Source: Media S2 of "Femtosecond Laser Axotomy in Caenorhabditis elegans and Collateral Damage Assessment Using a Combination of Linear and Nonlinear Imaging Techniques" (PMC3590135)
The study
The authors aim a tightly focused femtosecond laser (868 nm, about 90 mW, 200 ms exposure) at single axons of D-type motoneurons in living C. elegans, and use several kinds of microscopy on one instrument to check the target and the tissue around it. Worms are L4 larvae on agar pads with levamisole, which limits movement.

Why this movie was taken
It records one laser procedure live. Green is confocal fluorescence, most likely GFP in D-type motoneurons (strain juIs76, unc-25::GFP; the strain is not stated for this file). Grey is laser-scanned transmitted light, which shows the worm's body and cuticle. The two are overlaid in a single panel. The target is on a commissure, an axon lying between cuticle and body wall muscle, about 1-5 µm from the nerve cord; muscle is not labelled in this strain. No clock, scale bar or target mark is visible in the frames supplied; frame interval and the moment of the laser exposure are not given.

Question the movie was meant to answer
What, if anything, happens to the targeted axon and to the surrounding tissue during and after the laser exposure?

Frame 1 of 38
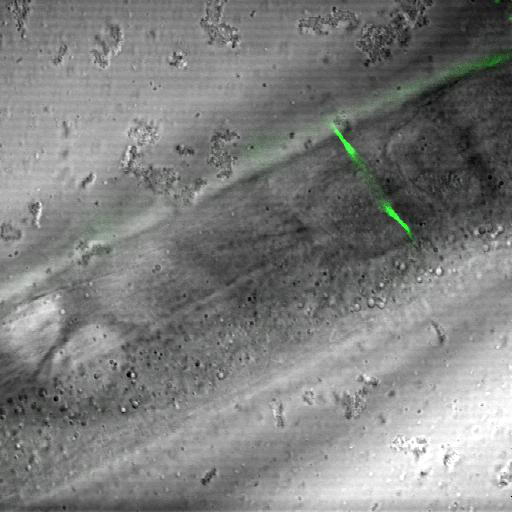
A D-type GABAergic motoneuron spans this stretch of body wall with its commissure, the axon segment that links the ventral and dorsal nerve cords between cuticle and muscle. D neurons inhibit body wall muscle on one side while the opposite side contracts, which shapes the bends of crawling; here levamisole limits movement. The unc-25 promoter, which drives the GABA-synthesis gene, probably supplies the GFP, so cytoplasm fills the axon with signal while muscle and epidermis stay unlabelled and appear only in transmitted light.

The experiment asks whether a brief, tightly focused infrared exposure can sever this axon by nonlinear absorption at the focus while sparing cuticle and muscle a few micrometres away.

The commissure leaves the blurred, GFP-positive cord along the body edge and runs inward as two sharp, bright stretches joined by a dim, broader one. Faint GFP continues through the middle, so the axon probably arches out of the confocal plane there as it follows the curved body wall, though an earlier lesion or bleaching cannot be excluded from one frame. The body outline looks intact, with no obvious bubble or rupture. A granular patch by the cord junction resembles deposits outside the worm, so it is not evidence of injury. This is the baseline for judging later change.

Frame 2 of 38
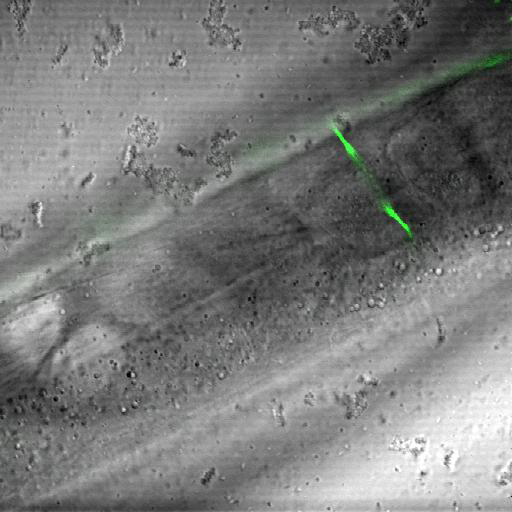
The commissure did not visibly change over this interval: its two bright GFP-filled stretches and the dim bridge between them keep the same positions, and neither bright end has retracted or swollen. If the laser had been fired in this interval, a clean cut would be expected to leave a GFP-free gap, and none has appeared. The dim middle is therefore a stable feature at this time scale, which fits an axon curving out of focus, though it still does not exclude an older lesion.

The body wall also holds still, with the cuticle edge and internal granules in register. Levamisole probably explains this: it activates acetylcholine receptors on body wall muscle and keeps the muscle contracted, so the worm cannot bend. This paralysis acts on muscle directly, so the stillness says nothing about whether the D neuron is signalling. No bubble or rupture has formed in the tissue around the axon.

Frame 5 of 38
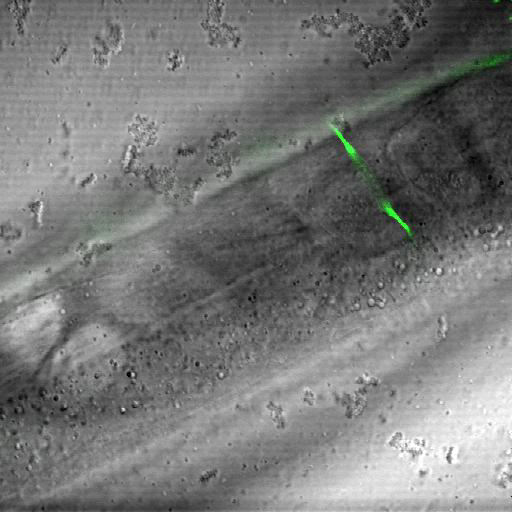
The commissure shows no sign of being cut over these three intervals: both GFP-filled stretches keep their length and position, and GFP still runs through the dim bridge between them. Repeated confocal scanning has not noticeably faded the axon, so a later sudden, local loss of GFP would be hard to blame on ordinary imaging. The brightest stretches may be saturated, however, which could hide a small loss.

The bridge's persistence slightly weakens the bleaching explanation. Soluble GFP diffuses along an open axon and should refill a short bleached stretch, probably within seconds, yet the bridge has not brightened. The unknown frame interval limits this argument, and an axon arching out of focus remains the simpler reading.

The cuticle edge and the rounded granules deeper in the body, probably intestinal or epidermal storage granules, stay in register, with no bubble or tissue displacement near the axon.

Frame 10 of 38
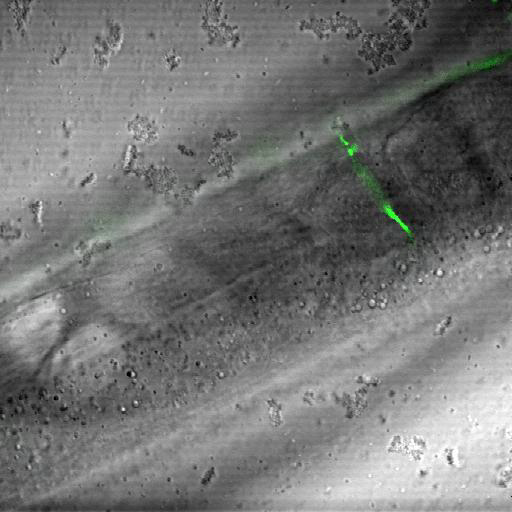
The commissure has abruptly been injured beside the nerve cord, most likely by the laser. Its cord-side stretch, smooth through frame 9, is by frame 10 a thin, broken strand ending in a compact GFP-filled bead with a faint fringe to one side. Multiphoton absorption at the focus probably created a low-density plasma that ruptured membrane and cytoskeleton. The bead may be cytoplasm gathering at a damaged end, and the fringe may be leaked GFP or membrane debris. A faint haze also appears for the first time along the body edge beside the strand, as escaping GFP would.

Bleaching could dim this stretch but would not readily explain the bead, fringe or haze. Complete severing is not proven, because narrow dim segments may still connect the pieces out of focus. The bridge brightens by about a third in the same frame, probably because the arched axon moves nearer the focal plane, though cytoplasm pushed along it could contribute.

The body wall responds at once. Tissue on both sides shifts slightly toward the wound along the body, and tissue beside it moves away from the body edge, while deposits outside stay put. Convergent motion is not a stage or simple focus shift; it fits the start of a local muscle contraction, although muscle is unlabelled. No bubble or cuticle rupture is visible.

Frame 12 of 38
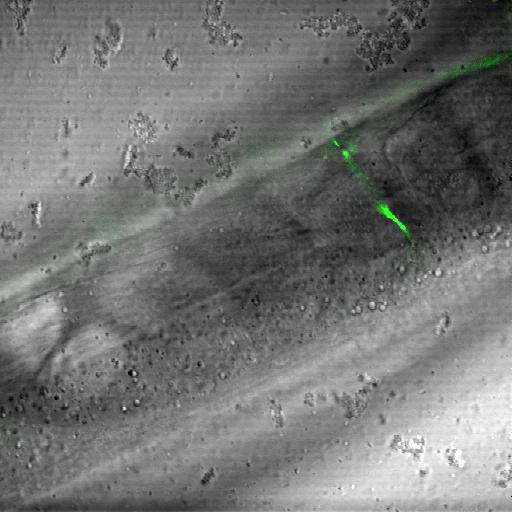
The injured axon appears to be leaking cytoplasm into the tissue beside it. The fringe of GFP next to the bead becomes a distinct patch off the axon by frame 11, then turns diffuse and fainter by frame 12, while the haze along the body edge beside the strand strengthens. Soluble GFP escaping through torn membrane and spreading under the cuticle would do this; bleaching would not create signal outside the axon.

The cord-side strand is shorter and a darker break now separates it from the bead, which strengthens the case for severing, although a thin out-of-focus link remains possible. The bridge loses its frame-10 brightening and the near end of the far stretch broadens, which the moving tissue could cause by changing the axon's focus.

The body wall is contracting, most likely through its muscle. Tissue on both sides is drawn toward a zone that starts at the wound, and the inward bulge in this zone moves away along the body between frames 10 and 12. The whole visible axon is carried along the body, the wounded part more than the far stretch, while outside deposits barely move. Elastic recoil would be expected to stay at the wound, so a spreading contraction fits better. In other work, body wall muscle cells are electrically coupled (PMC3793928), which could carry such a response. No bubble or cuticle rupture is visible.

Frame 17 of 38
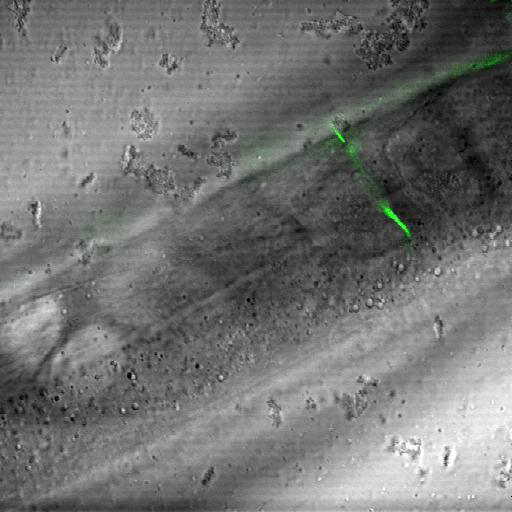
The wounded axon is settling into two separate pieces while the contraction moves on. The inward bulge of the body wall travels away from the wound along the body, reaching nearly twice the visible commissure's length from it by frame 16, and tissue beside the wound relaxes behind it. A displacement that keeps its size as it travels fits muscle excitation better than a passive shove from the laser, although no muscle marker shows this directly.

The compact GFP bead fades within about one frame to a soft patch. Its contents may have escaped or spread, although a focus change could also blur it. The cord-side stump becomes a longer, bright, sharply ended rod by frame 13, just as tissue around it returns toward its place, with a dark break between it and the patch. The return into focus probably explains much of this, though GFP may also refill it from the cord. The earlier shortening was therefore not lasting retraction.

Leaked GFP spreads as a haze along the body edge beside the stump and is brightest around frame 15, then begins to fade. That fits a leak that has slowed. Injured axons elsewhere can reseal, but resealing is not visible here. The far stretch stays bright while its near end narrows, and no bubble or cuticle rupture appears.

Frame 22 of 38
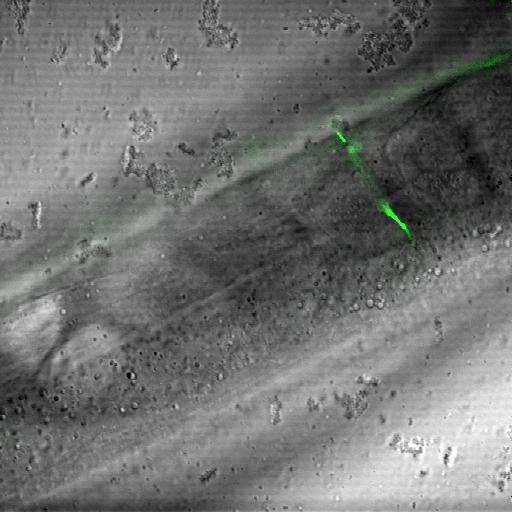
The two pieces of the axon remain separate, and GFP signal is rising again at the damaged end of the far piece. Beside the dark break, the soft patch regains a small, brighter core by frame 22, with about half again as much signal as in frame 17, and the bridge behind it becomes slightly stronger. GFP diffusing along the far piece toward a partly closed end could produce both changes, and a freely leaking tip would be less likely to hold it. The cord-side rod also brightens a little, so a slow return of the wounded region into focus may contribute. The small patch just off the axis beside the tip is now distinct.

The far stretch becomes dimmer toward its outer end. This could be redistribution of cytoplasm, but a slight focus change could explain much of it.

The haze of leaked GFP along the body edge is fading slowly, so clearance now appears to exceed any further leak. The rod looks slightly dimmer at its cord end, while its cut end stays put, so this is not retraction from the wound. Body-wall contours near the wound are almost steady, and the last of the displacement is relaxing farther along the body, with no sign of spreading damage.

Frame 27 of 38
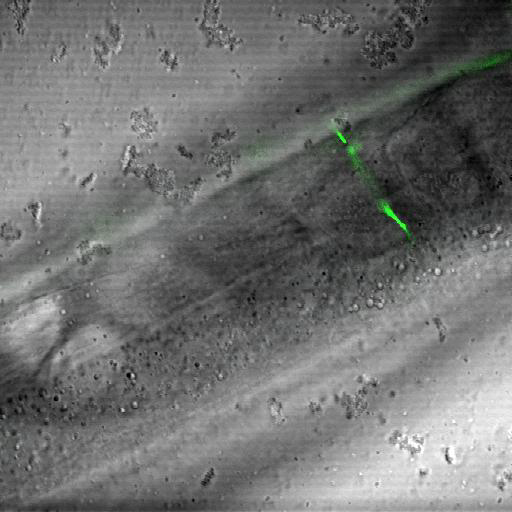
The cut axon holds its two-piece form over this interval: the dark break beside the cord neither widens nor refills with GFP. The two pieces are therefore not visibly exchanging cytoplasm, and neither cut end is retracting. Regrowth would not be expected yet if the movie spans only minutes; other C. elegans work scores regrowth of cut GABA motor neurons 16-18 hours after injury (PMC12867548).

The damaged end of the far piece keeps the signal it regained, rising slightly until about frame 26 before slipping back. A gain that lasts this long is not a one-frame focus flicker, so GFP retained at a closed or slowly leaking end remains a good reading, although a lasting change in focal position is possible. The haze along the body edge continues to fade, to about half its peak, while the axon itself loses little signal. Leaked protein is therefore probably dispersing or being cleared, rather than simply bleaching, and leakage is now slow or has stopped.

The cord-side rod brightens slightly. The outer end of the far stretch dims a little more, but no new swellings form along it. Nearby body-wall contours and storage granules remain in place, with no sign of delayed damage.

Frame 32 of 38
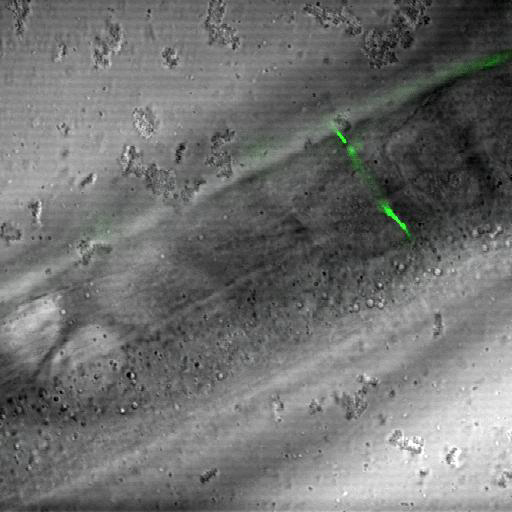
The severed axon is in a quiet phase: the two pieces keep their positions, and the dark break between the cord-side rod and the far piece neither refills nor widens. With GFP on both sides, this lasting gap fits a physical cut better than bleaching, because an open axon should let GFP diffuse back in. A link too thin to resolve remains possible.

Signal outside the axon now behaves as two separate pools. The haze along the body edge keeps fading, to about a third of its peak, as soluble GFP that escaped would. The small faint patch beside the damaged tip of the far piece barely changes, so leakage of free protein does not explain it well. It may be cytoplasm in a membrane fragment, protein trapped in the narrow space along the body wall, or autofluorescent laser-damaged tissue, which this study reports in another of its axotomy recordings.

The far piece shows no new beading or fragmentation, and nearby tissue contours hold still, with no late bubble or rupture. Because muscle and epidermis are unlabelled, this rules out gross disruption but not subtler damage to their membranes or contractile filaments.

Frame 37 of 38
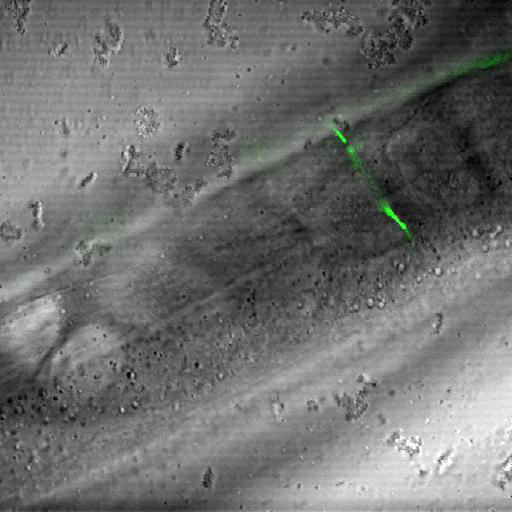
The severed axon stays in the same state: the cord-side rod and far piece keep their positions, and the dark break neither fills nor widens. The small patch beside the damaged tip also remains, while the haze along the body edge has fallen to about a fifth of its peak. That contrast favours trapped or membrane-bound GFP, or autofluorescent damaged tissue, over freely dispersing protein for the patch. Slight changes in how sharp the far piece looks are within focus flicker.

The lack of degeneration does not show that both pieces will survive. D neuron cell bodies lie in the ventral cord, so if this is that cord, the rod is still attached to its soma and the far piece is cut off. In other C. elegans work, severed axon pieces degenerate poorly and many remain at 24 hours (PMC10675840), so intact pieces are expected here and say little about eventual fate.

Only loose particles outside the worm clearly move, while body-wall contours and storage granules hold still. The visible lasting injury therefore remains confined to the axon and its immediate surroundings, within what unlabelled tissue can reveal.

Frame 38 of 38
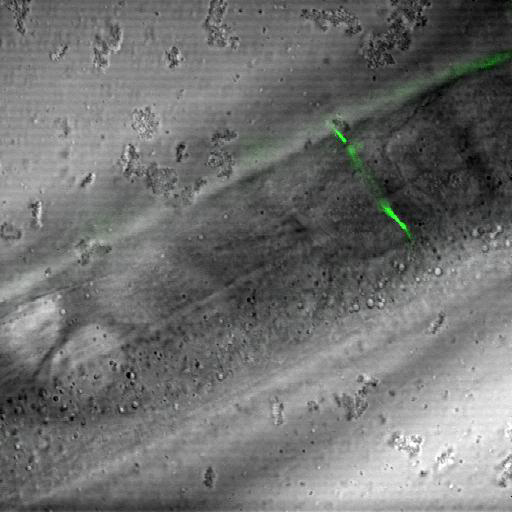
The severed axon did not visibly change over this last interval. The dark break remains between the cord-side rod and the far piece, and the faint patch still lies beside the damaged tip. The tip looks slightly less concentrated, but this difference is within the focus flicker seen earlier.

The system has gone through three phases: an abrupt rupture with GFP spilling from the axon, a wave of body-wall displacement that began at the wound and passed along the body, then slow settling. During settling, the damaged tip of the far piece regained and kept signal while the leaked haze faded, with no rejoining, retraction or new beading. Retained GFP in both pieces fits ends that have resealed or are leaking too slowly to detect, though the membrane itself is not visible. The lasting break makes a cut the best reading, but only a later check for GFP recovery, degeneration or regrowth would confirm it.

Body-wall contours near the wound hold still, having come to rest slightly displaced along the body, and only loose material outside the worm, possibly bacterial clumps, shifts. Gross collateral damage is not evident, but the body wall did respond; finer injury to unlabelled muscle or epidermis remains untested.

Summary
D-type motoneurons inhibit body wall muscle and send commissures between the nerve cords, beneath the cuticle. GFP, probably soluble, fills the axon, so breaks and spilled signal report injury. From frames 1 to 9 the axon held steady: two bright stretches joined by a dim bridge, probably where it curves out of focus. By frame 10 the stretch beside the cord had become a thin, broken strand ending in a bead, most likely because the laser pulse ruptured membrane and cytoskeleton. GFP appeared beside the axon and spread as a haze along the body edge, brightest near frame 15, as leaking cytoplasm would. At the same time tissue was drawn toward the wound, and this displacement travelled away along the body until about frame 16, probably as a muscle contraction. By frame 13 the cord-side stump was a bright rod again, and by frame 17 a dark break separated it from a soft tip on the far piece. From about frame 18 to 26 that tip regained signal and then largely kept it, while the haze faded to about a fifth of its peak. The pieces neither rejoined, retracted nor fragmented, which suggests that leakage slowed or the ends resealed. The frame interval is unknown, so rates cannot be given in seconds.

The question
The movie answers partly. For the axon the evidence is good: it is intact in frame 1, acutely damaged in frame 10 and divided by a dark break in frames 17, 32 and 38. GFP beside the axon and the lack of refilling favour cutting over bleaching, although a link too thin or too far out of focus to see remains possible. For the surrounding tissue, a real but brief mechanical response runs from frame 10 to about 16, after which contours rest close to, though slightly shifted from, their starting positions. No bubble, cuticle rupture or spreading damage is visible, whereas Media S1 of the same study shows a bubble that lasts several frames. Muscle and epidermis are unlabelled, so fine damage cannot be judged, and a bubble shorter than the frame interval would be missed.

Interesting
1. Signal outside the axon forms two pools. A haze along the body edge rises after injury and then fades while the axon keeps most of its GFP, so it is probably leaked protein dispersing. A small patch beside the damaged tip persists to frame 38. It may be a membrane-bound fragment, trapped protein or autofluorescent damaged tissue, which Media S1 is described as showing. Confidence is good for the two behaviours, low for the patch's nature. Spectral imaging, membrane-targeted GFP and bleaching of the patch would separate these.

2. The cut ends do not visibly retract, unlike in Media S1, and the far tip regains signal. Attachment to epidermis may hold the axon while resealing retains GFP. Confidence is good for the lack of retraction, low for resealing, because a slow focus change may explain some brightening. The stump's return by frame 13 coincides with relaxing tissue, so it is weak evidence for refilling. Axon–epidermis attachment mutants, a membrane-impermeant dye added after injury and calcium imaging would test this.

3. A wave of body-wall displacement starts at the wound and travels along the body despite levamisole, reaching nearly twice the visible commissure's length away. Its convergent, travelling form argues against a focus change or a passive push. Muscle excited by the laser or by injury, and spreading through electrically coupled muscle cells (PMC3793928), is a likely cause. Confidence is good for the wave, moderate for muscle as its source. Fast imaging with a muscle calcium reporter, gap junction mutants and control pulses beside the axon would help.

